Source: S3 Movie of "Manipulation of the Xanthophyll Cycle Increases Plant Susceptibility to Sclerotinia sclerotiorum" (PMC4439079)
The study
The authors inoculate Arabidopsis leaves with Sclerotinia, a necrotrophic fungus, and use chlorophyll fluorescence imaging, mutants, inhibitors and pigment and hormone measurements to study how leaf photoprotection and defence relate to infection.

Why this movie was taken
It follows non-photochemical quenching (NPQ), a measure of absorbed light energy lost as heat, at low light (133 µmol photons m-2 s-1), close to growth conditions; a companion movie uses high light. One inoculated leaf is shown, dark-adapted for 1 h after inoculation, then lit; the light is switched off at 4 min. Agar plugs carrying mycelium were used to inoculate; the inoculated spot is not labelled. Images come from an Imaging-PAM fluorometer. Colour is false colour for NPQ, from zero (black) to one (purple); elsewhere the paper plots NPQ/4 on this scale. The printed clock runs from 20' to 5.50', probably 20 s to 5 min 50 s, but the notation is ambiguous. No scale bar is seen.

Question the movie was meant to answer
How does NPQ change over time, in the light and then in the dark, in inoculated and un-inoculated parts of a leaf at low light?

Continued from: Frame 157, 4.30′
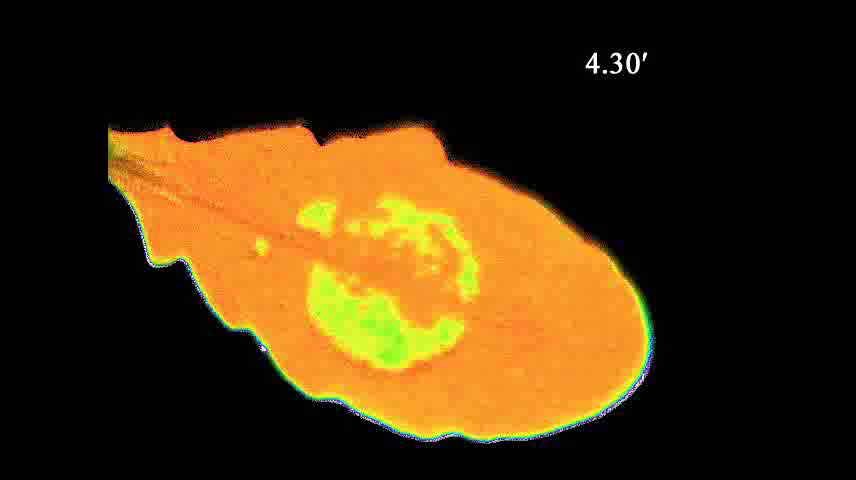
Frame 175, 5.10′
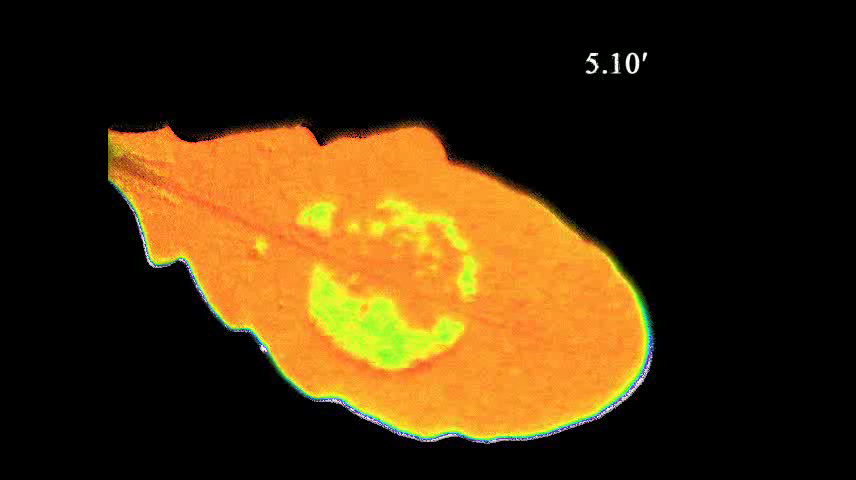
Healthy chloroplasts have now lost most of their rapidly relaxing heat dissipation: between about 30 and 70 s of darkness, NPQ in the blade hardly changes, apart from a slight further fall along the midrib. PsbS-dependent quenching has probably largely switched off as the lumen lost its protons, leaving a slower residue.

Early-leading lesion cells continue toward that blade level: the islands on the triangular patch's side thin further, the spot toward the petiole stays dim, and a small point inside the formerly strongest patch drops close to the blade. The former crescent and its immediate neighbours do not relax and persist as one continuous area with nearly the same outline. A gradient draining at the normal rate would not outlast the blade's so clearly, which makes retained zeaxanthin or photodamage more likely here. At this modest light, photodamage would imply cells already weakened by infection. A lumen kept acidic, by reverse ATP synthase activity or by fungal acid, cannot be excluded.

Just outside the former crescent, a narrow arc now reads below the blade. Cells at the probable plug edge may have altered reference fluorescence, but slight leaf movement could also produce it.

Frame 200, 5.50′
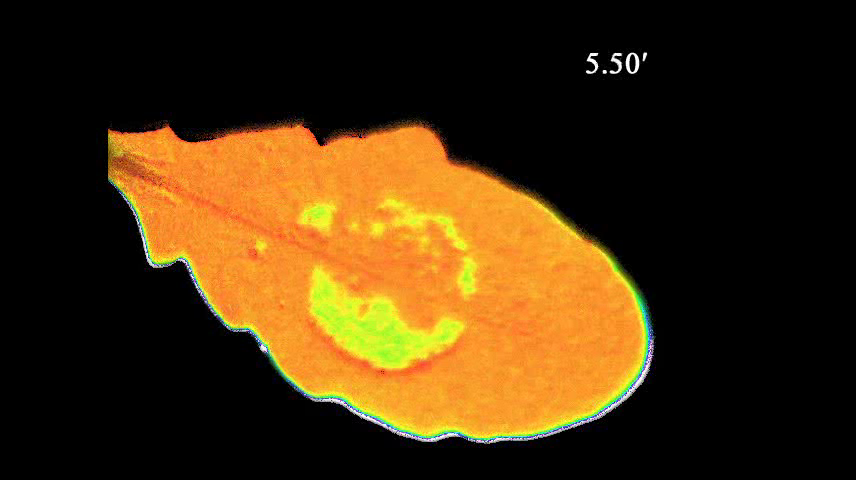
Some lesion cells are still giving up a little heat dissipation between about 70 and 110 s of darkness, while the healthy blade, already near its dark floor, barely changes except along the midrib. Early-leading tissue has come close to blade level in many places. The triangular patch, the broken rim and the spot toward the petiole shrink slightly, and a low point beside that spot is clearer. The large patch, now made mostly of former crescent, nearly keeps its level and outline, so its quenching outlasts rapid PsbS relaxation. In Arabidopsis, zeaxanthin-linked quenching relaxes over about 10 to 30 min (PMC5727089), so retained zeaxanthin could explain this, but less than two minutes of darkness cannot separate it from a persistent gradient or photodamage.

The narrow arc just outside the former crescent falls a little further below the blade. Infection or contact may have altered its dark-adapted reference fluorescence, or the leaf may have shifted slightly against that reference. Most lasting quenching stays inside the inoculated footprint, with no outward spread; the separate spot toward the petiole is the exception.

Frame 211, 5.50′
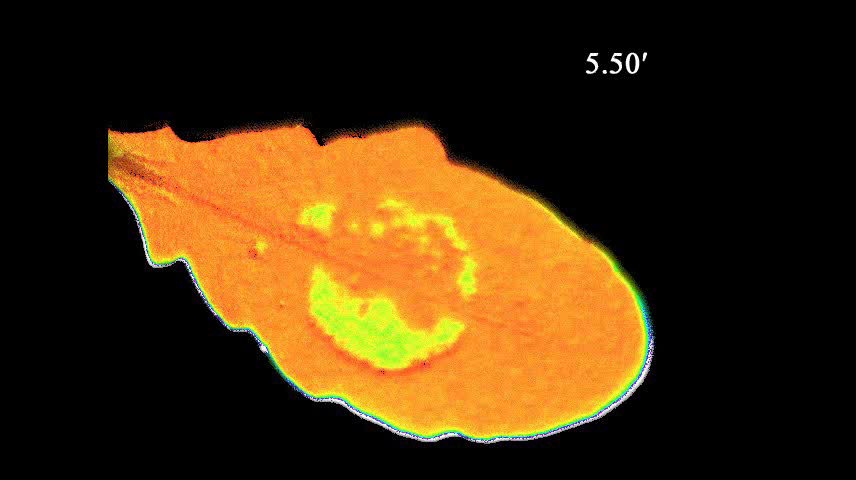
The leaf shows no new physiological response. The clock still reads 5.50′ and NPQ keeps the same levels and boundaries in blade and lesion, so this is almost certainly one dark reading held on screen, with only fine grain sharpening. It cannot show whether the lesion's lasting quenching would relax later.

The leaf's opposite margins read falsely high and low, and this edge effect has grown through the movie, as if the blade has shifted slightly since its dark-adapted reference. Weakly fluorescent tissue shifting this way would give a low reading beside a high one, so the low arc outside the former crescent and the low point beside the petiole-side spot may partly be misalignment.

The persistence of the large patch is far too broad to come from so small a shift. Most lasting quenching sits in that patch and in the broken rim, while cells along the midrib between them have relaxed to blade level, so inoculated tissue responds unevenly.

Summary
Chloroplasts shed excess absorbed light as heat when electron transport acidifies the thylakoid lumen and activates PsbS; zeaxanthin can add slower, longer-lasting quenching. From a dark reference of zero, healthy tissue raised NPQ to 1 min, then lowered it by 1.30–2.00, probably as the Calvin cycle began consuming ATP and ATP synthase released lumen protons. It then stayed nearly steady, with a slight upward creep until 4.00. A second reading is shown under the 2.00 label.

The probable inoculated area held two kinds of tissue. Interior patches led early and kept rising when the blade relaxed. A crescent near zero at 20 s, the triangular patch and much of the rim built quenching slowly but steadily throughout the light. By 4.00 most of the lesion exceeded the blade, except along the midrib.

In darkness the blade dropped within about 10 s (4.10), then changed little. The early leaders dropped at least as much and by 5.50 many were close to the blade. The slow starters hardly relaxed, so the crescent, lowest at 20 s, ended among the most quenched. Most of the disturbance kept a fixed footprint, with no visible spread in these six minutes.

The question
Un-inoculated tissue shows a transient: NPQ peaks among the readings near 1.00, falls by 2.00, stays low in the light and drops further in darkness. The probable inoculated tissue is initially mixed (20′, 1.00), then mostly stays above the blade (2.00–4.00). In darkness its early-leading part relaxes over about a minute or two and its slow-starting part barely relaxes by 5.50.

The movie answers the descriptive question fairly clearly, but only partly overall. It shows one leaf, the inoculated spot is unlabelled, there is no mock-plug control, and leaf movement distorts edges late on. The paper's high-light movie (S2) shows a similar disc that builds NPQ slowly, stays below the blade in light and keeps it in darkness, so slow build-up with slow loss is not peculiar to this leaf. This movie cannot show whether zeaxanthin, a persistent proton gradient or photodamage causes the lasting quenching, or whether the fungus itself causes the difference.

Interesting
1. Within the lesion, NPQ at 1 min predicts the opposite of NPQ at the end: the slowest tissue to quench is the slowest to relax. I am confident of this reversal, less so of its cause. Acidity is one candidate: in the paper's S4 movie, tissue infiltrated with oxalate at pH 3 keeps NPQ in darkness while the pH 7 leaf loses nearly all of it. Testing needs mock plugs, acid-only plugs, raw fluorescence, longer darkness, and npq1 (no violaxanthin de-epoxidase activity) and npq4 (no PsbS) leaves.

2. Tissue along the midrib inside the footprint behaves like the blade. The discs in S1 and S2 spare the midrib too, so the pattern recurs. Veins may resist early infection or simply touch the plug less; the cause is a guess. Hyphal staining after imaging, and plugs placed on and off veins, would separate these.

3. The basal midrib never shows the blade's transient: it lags at 1.00, keeps rising until 4.00, then loses more than half its NPQ within 10 s of darkness. Slow carbon-fixation activation or limited CO₂ in thick tissue could keep its proton gradient high. I am moderately sure, since fluorescence is weak there, but a collapse timed to light-off is hard to blame on movement. Uninfected leaves at raised CO₂, with electrochromic-shift measurements of the proton gradient, would test it.

